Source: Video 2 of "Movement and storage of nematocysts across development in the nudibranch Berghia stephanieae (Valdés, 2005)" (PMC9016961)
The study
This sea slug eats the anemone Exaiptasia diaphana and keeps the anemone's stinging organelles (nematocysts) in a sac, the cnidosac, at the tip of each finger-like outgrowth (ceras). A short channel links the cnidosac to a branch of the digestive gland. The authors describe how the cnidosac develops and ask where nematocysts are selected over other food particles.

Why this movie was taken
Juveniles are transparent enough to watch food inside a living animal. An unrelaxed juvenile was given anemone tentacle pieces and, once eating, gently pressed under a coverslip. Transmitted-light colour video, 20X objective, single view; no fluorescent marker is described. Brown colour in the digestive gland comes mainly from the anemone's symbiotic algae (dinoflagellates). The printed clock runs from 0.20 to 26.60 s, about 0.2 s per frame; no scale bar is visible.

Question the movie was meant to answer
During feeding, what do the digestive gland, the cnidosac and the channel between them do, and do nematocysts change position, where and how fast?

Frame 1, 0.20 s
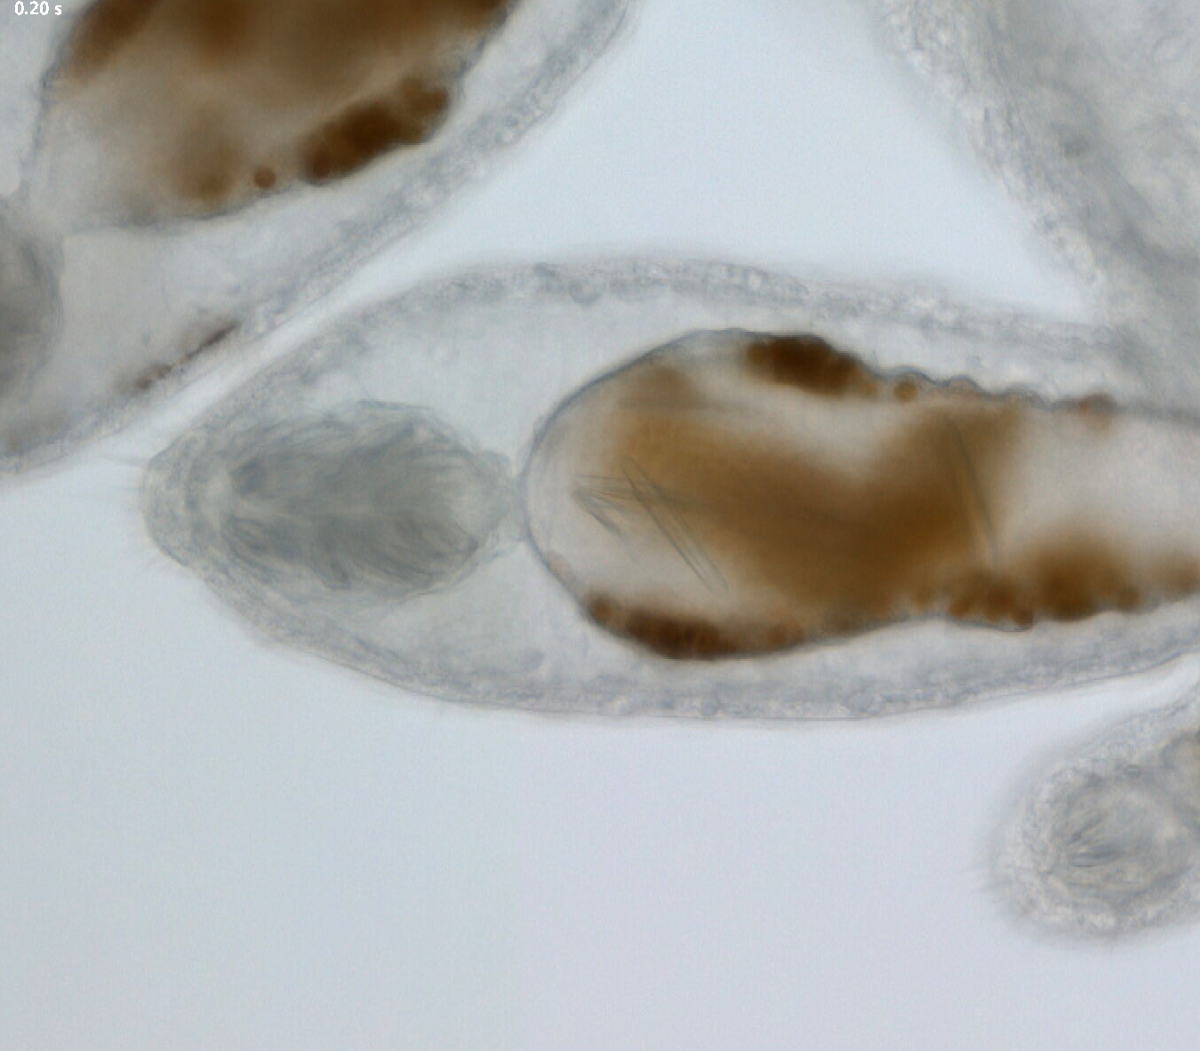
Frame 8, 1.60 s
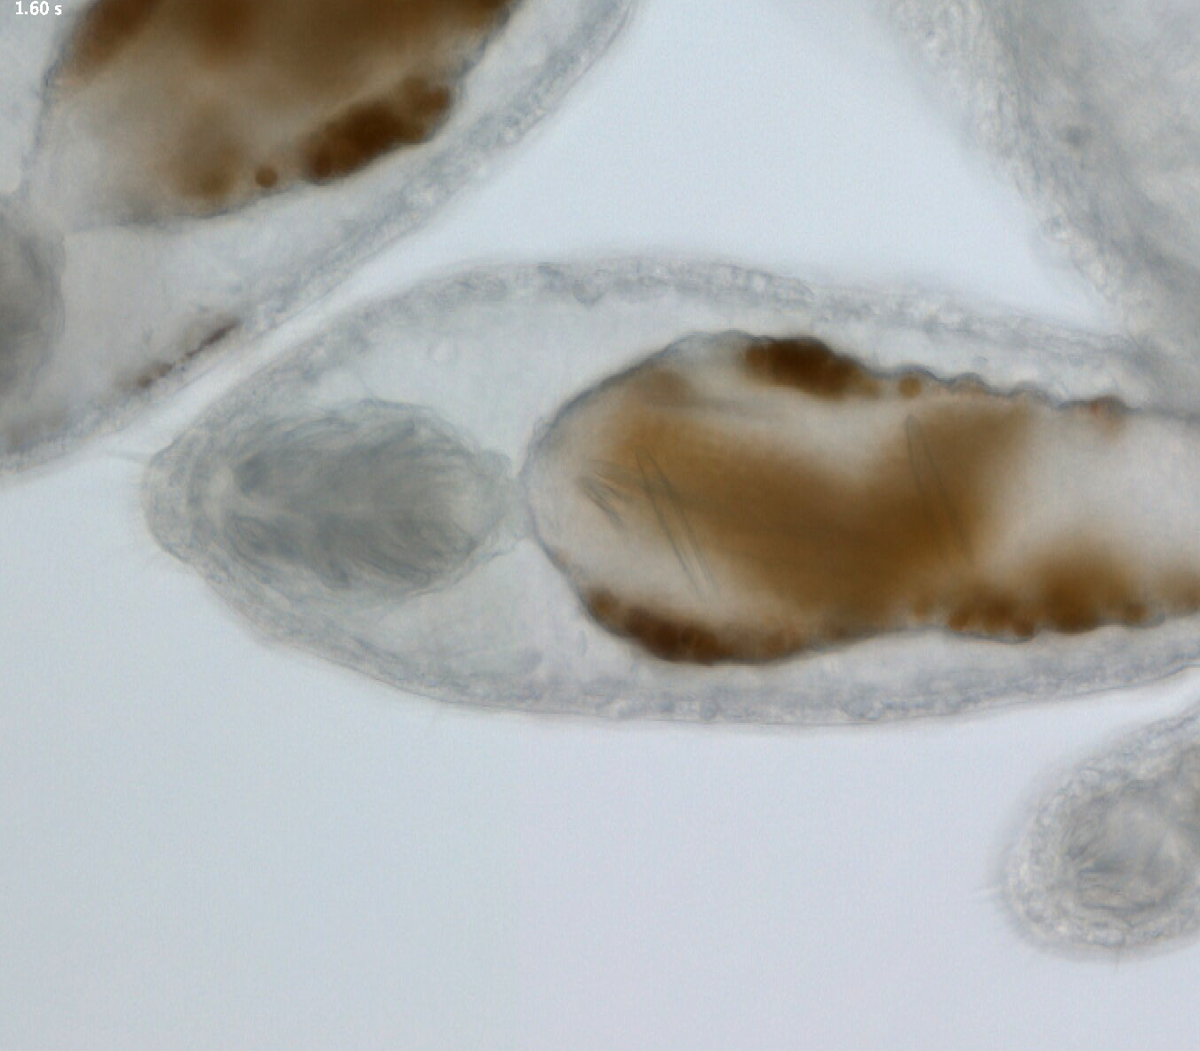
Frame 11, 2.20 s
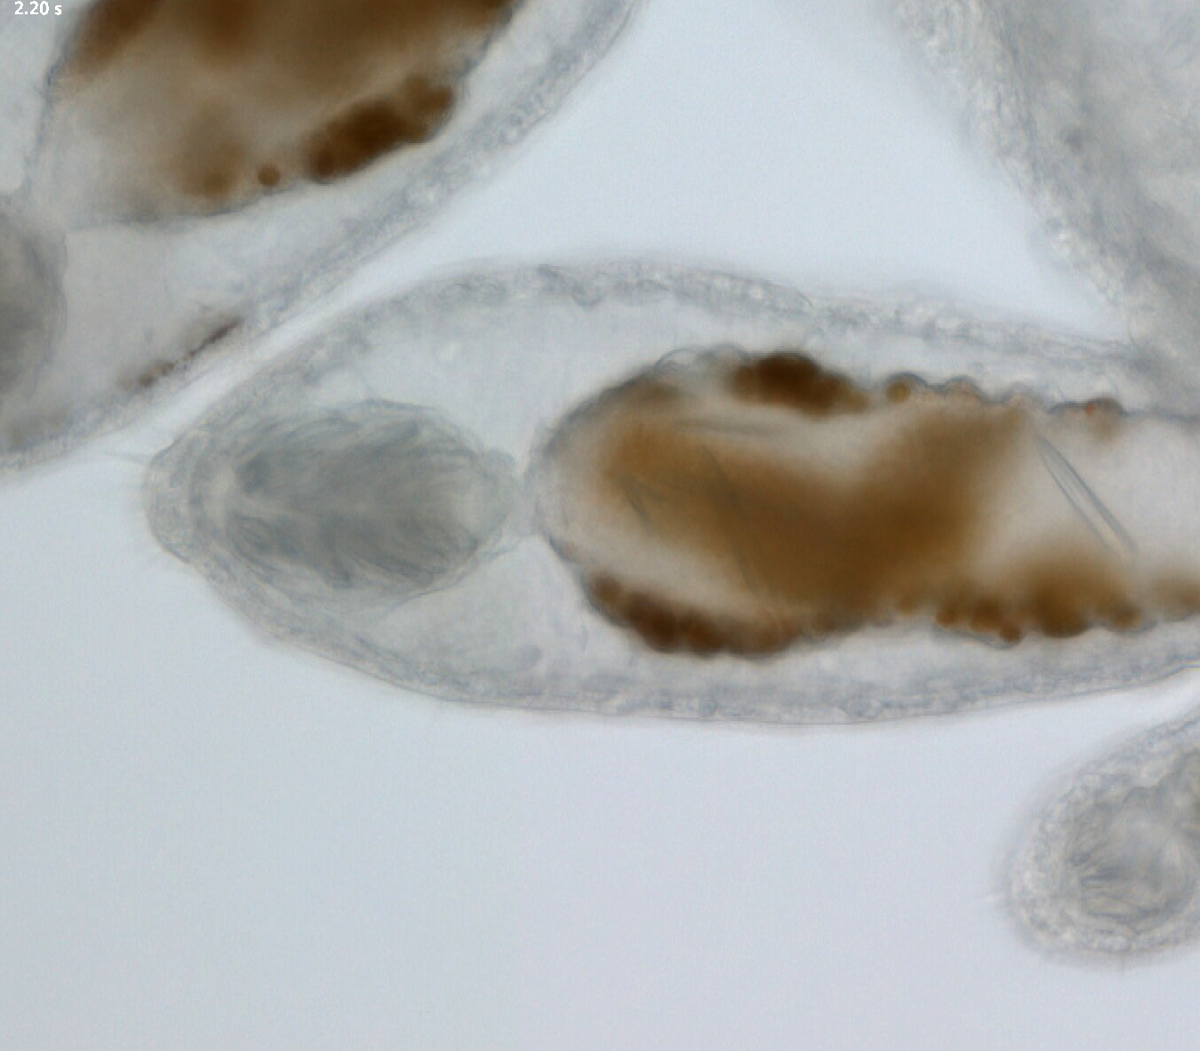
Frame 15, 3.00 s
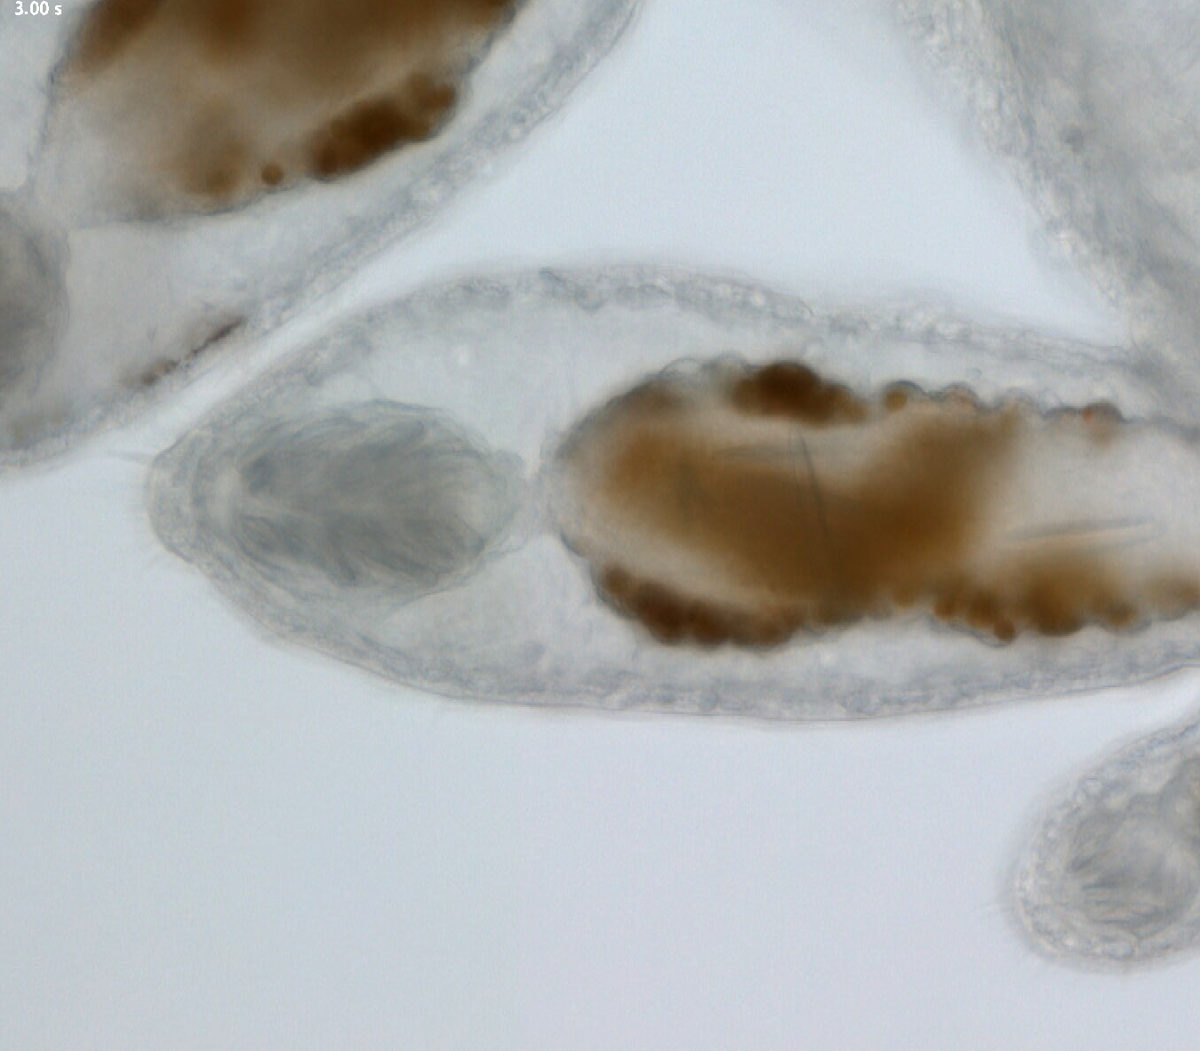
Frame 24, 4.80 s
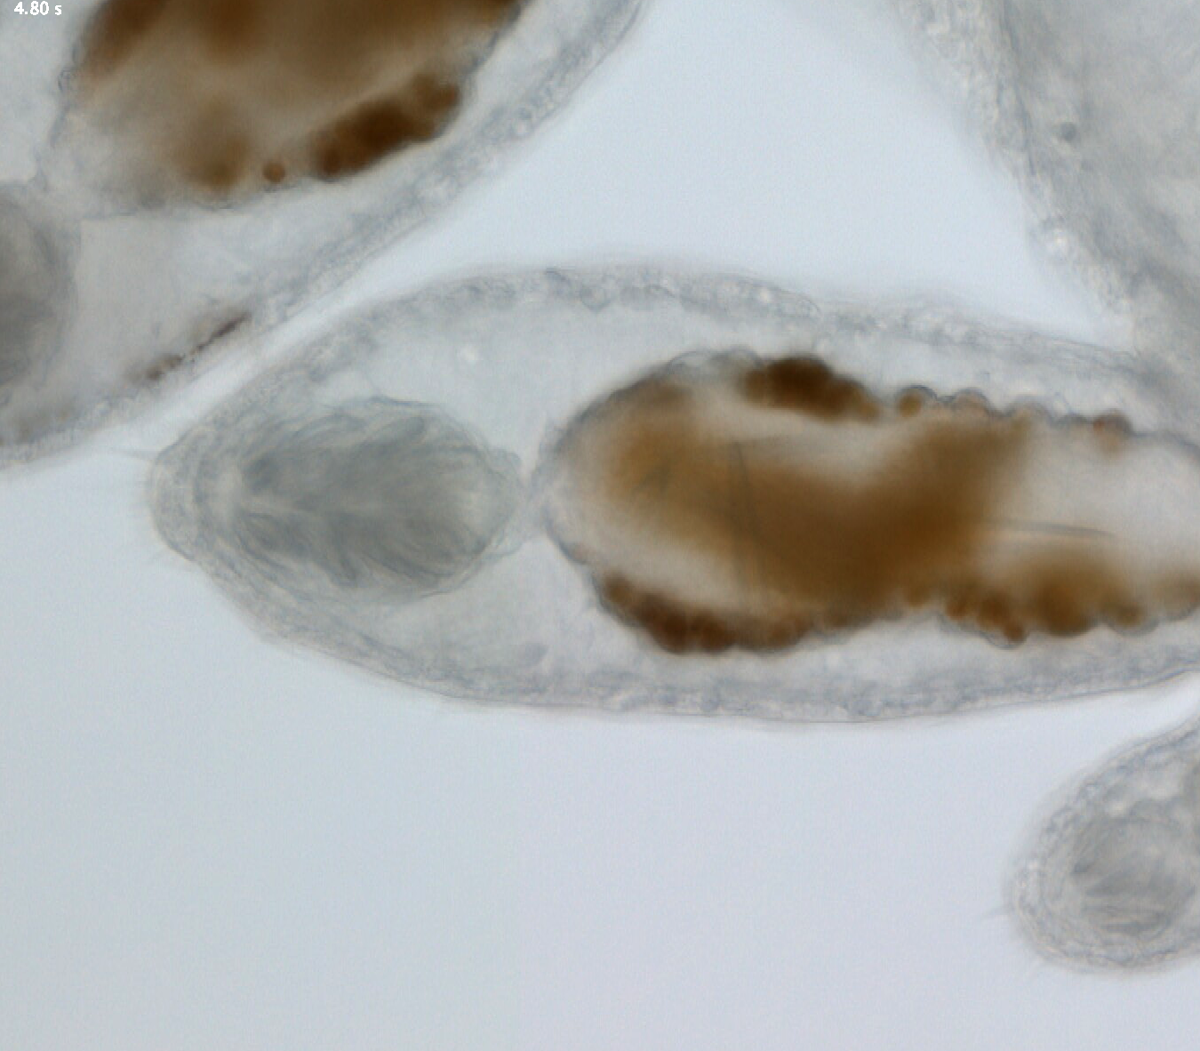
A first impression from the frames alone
The immobile algal 'food mass' may be gland wall rather than lumen contents. Seen: the brown mass keeps the same notched V shape and the same slanted basal edge throughout. It survives two contractions and refills that carry capsules a length or more, and it shifts mainly with the wall. Capsules fade and reappear as if passing in front of or behind it. Inference: it may be out-of-focus digestive epithelium or a wall fold loaded with algae, not cohesive food. If so, few free algae were in the lumen, and the absence of brown material in the channel says little about selection. The notes treated this mass as food that capsules slip through, so the apparent enrichment of nematocysts before the channel would also weaken.

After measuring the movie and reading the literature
Brown "food" in sea-slug gland may be wall
In one gland branch, a brown V-shaped mass moves with the gland wall while stinging capsules sweep past it, so it is not loose food and is more likely algae-loaded wall tissue, although food stuck to the wall is not ruled out.

The test that would decide the matter, the depth of the brown colour, cannot be run on this single-plane movie. What follows concerns one ceras and two contractions.

The gland branch contains a diffuse brown V. The first reader suspected gland wall and not food. The observation holds: the V returns with the same notch and slanted basal edge after 2 of 2 contractions. Three of four points on it follow a fit to in-focus wall clumps, with residuals of 5-9 px against 18-19 px of motion; the fourth, the distal arm, fits poorly. The wall calibration is loose, and the mass is not rigid: it narrows and darkens as the gland contracts.

Two tests speak against loose contents. First, both tracked capsules move independently. One crosses from x~703 to 1061 while the core moves 41 px the other way; another goes out and back while the core barely shifts. Second, the gland narrows by 35%, yet its total brown index stays within 5.4%, and no plume appears in the clear lumen or cnidosac. The same index does detect free algae in Video 3, rising from 0.199 to 0.675 and falling again. One measurement is less tidy: within a wall-scaled window the V alone loses 8.3% at peak contraction, while the clump zone gains. It recovers afterwards, as overlap in projection would give, but pigment in the V alone is not shown to be constant.

The best explanation is algae-loaded epithelium seen out of focus, about 70%. Food stuck to the inner wall, about 22%, predicts the same motion. Juvenile sections keep this rival alive, because they show gland branches crowded with algae, while an adult section shows a thick wall layer of round bodies. Capsule fading does not reveal which lies in front.

The paper does not raise the question; Fig. 6 labels the region only as digestive gland, and Fig. 5 concerns another movie. Algae in digestive-gland epithelial cells are already stated for this species (PMC8279152) and well shown in a relative (PMC10730344). What is left as new is only the reading of this movie.

If the V is wall, few free algae lay near this channel, and their absence from the cnidosac here says little about selection. The paper's own argument is untouched, because it rests on algae entering the cnidosac in Video 3. A focal stack or autofluorescence section of a feeding ceras would settle it.

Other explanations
1. Food or mucus-bound algae stuck to the inner wall, capsules flowing past: about 22%. For: would move with the wall and keep its pigment; the animal had just been fed; Fig. 3 sections show gland branches full of algae. Against: same V after 2 of 2 strong contractions, with capsules crossing its projected width. Not separable here without depth.
2. Loose suspended algae or a free plug: about 3%. Against: capsule +358 px while the core moves -41; no plume; whole-gland pigment within 5.4%. For: the V window alone loses 3.7-8.3% in contraction, but this is regained and matched by a gain in the clump zone. Positive control: in Video 3 free algae raise the cnidosac index from 0.199 to 0.675 and back to about 0.18.
3. Another structure above or below the gland: about 5%. Against: it deforms and darkens with this gland's own contraction.
4. Artefact of drift, display or repeated frames: excluded (capsules and mass move differently in the same frames).

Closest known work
Nearest: PMC8279152 (opened, passages): B. stephanieae incorporates Symbiodiniaceae in epithelial cells of the digestive gland. Same species and location; a cited statement, no live movement. PMC10730344 (opened, passages): in Pteraeolidia semperi, algae are overwhelmingly intracellular with few in the lumen of a fresh animal; different species, fixed tissue. PMC8388370 (opened, passages): algae in B. stephanieae cerata by fluorescence and counts, losses by defecation; does not resolve wall versus lumen. PMC12205514 (opened, passages): phagocytic digestive cells of the gland; no test of this point. Left as new: only the measurement that the brown mass in this one movie travels with the wall while capsules do not.

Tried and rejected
Automatic capsule trackers locked onto wrong features; replaced by knot-guided minima, whose first point for the second capsule (frame 9, zero contrast) is dropped. Distal-tip tracker jumped; discarded. Fine-texture persistence in the V core (0.67-0.73 in several pairs) not used: pale lumen gave 0.3-0.86. Fixed clear-lumen window replaced by a wall-following one. Fixed-inset V window (-24%) replaced by a wall-scaled one (-8.3%); both reported. Capsule fading cannot give depth order.

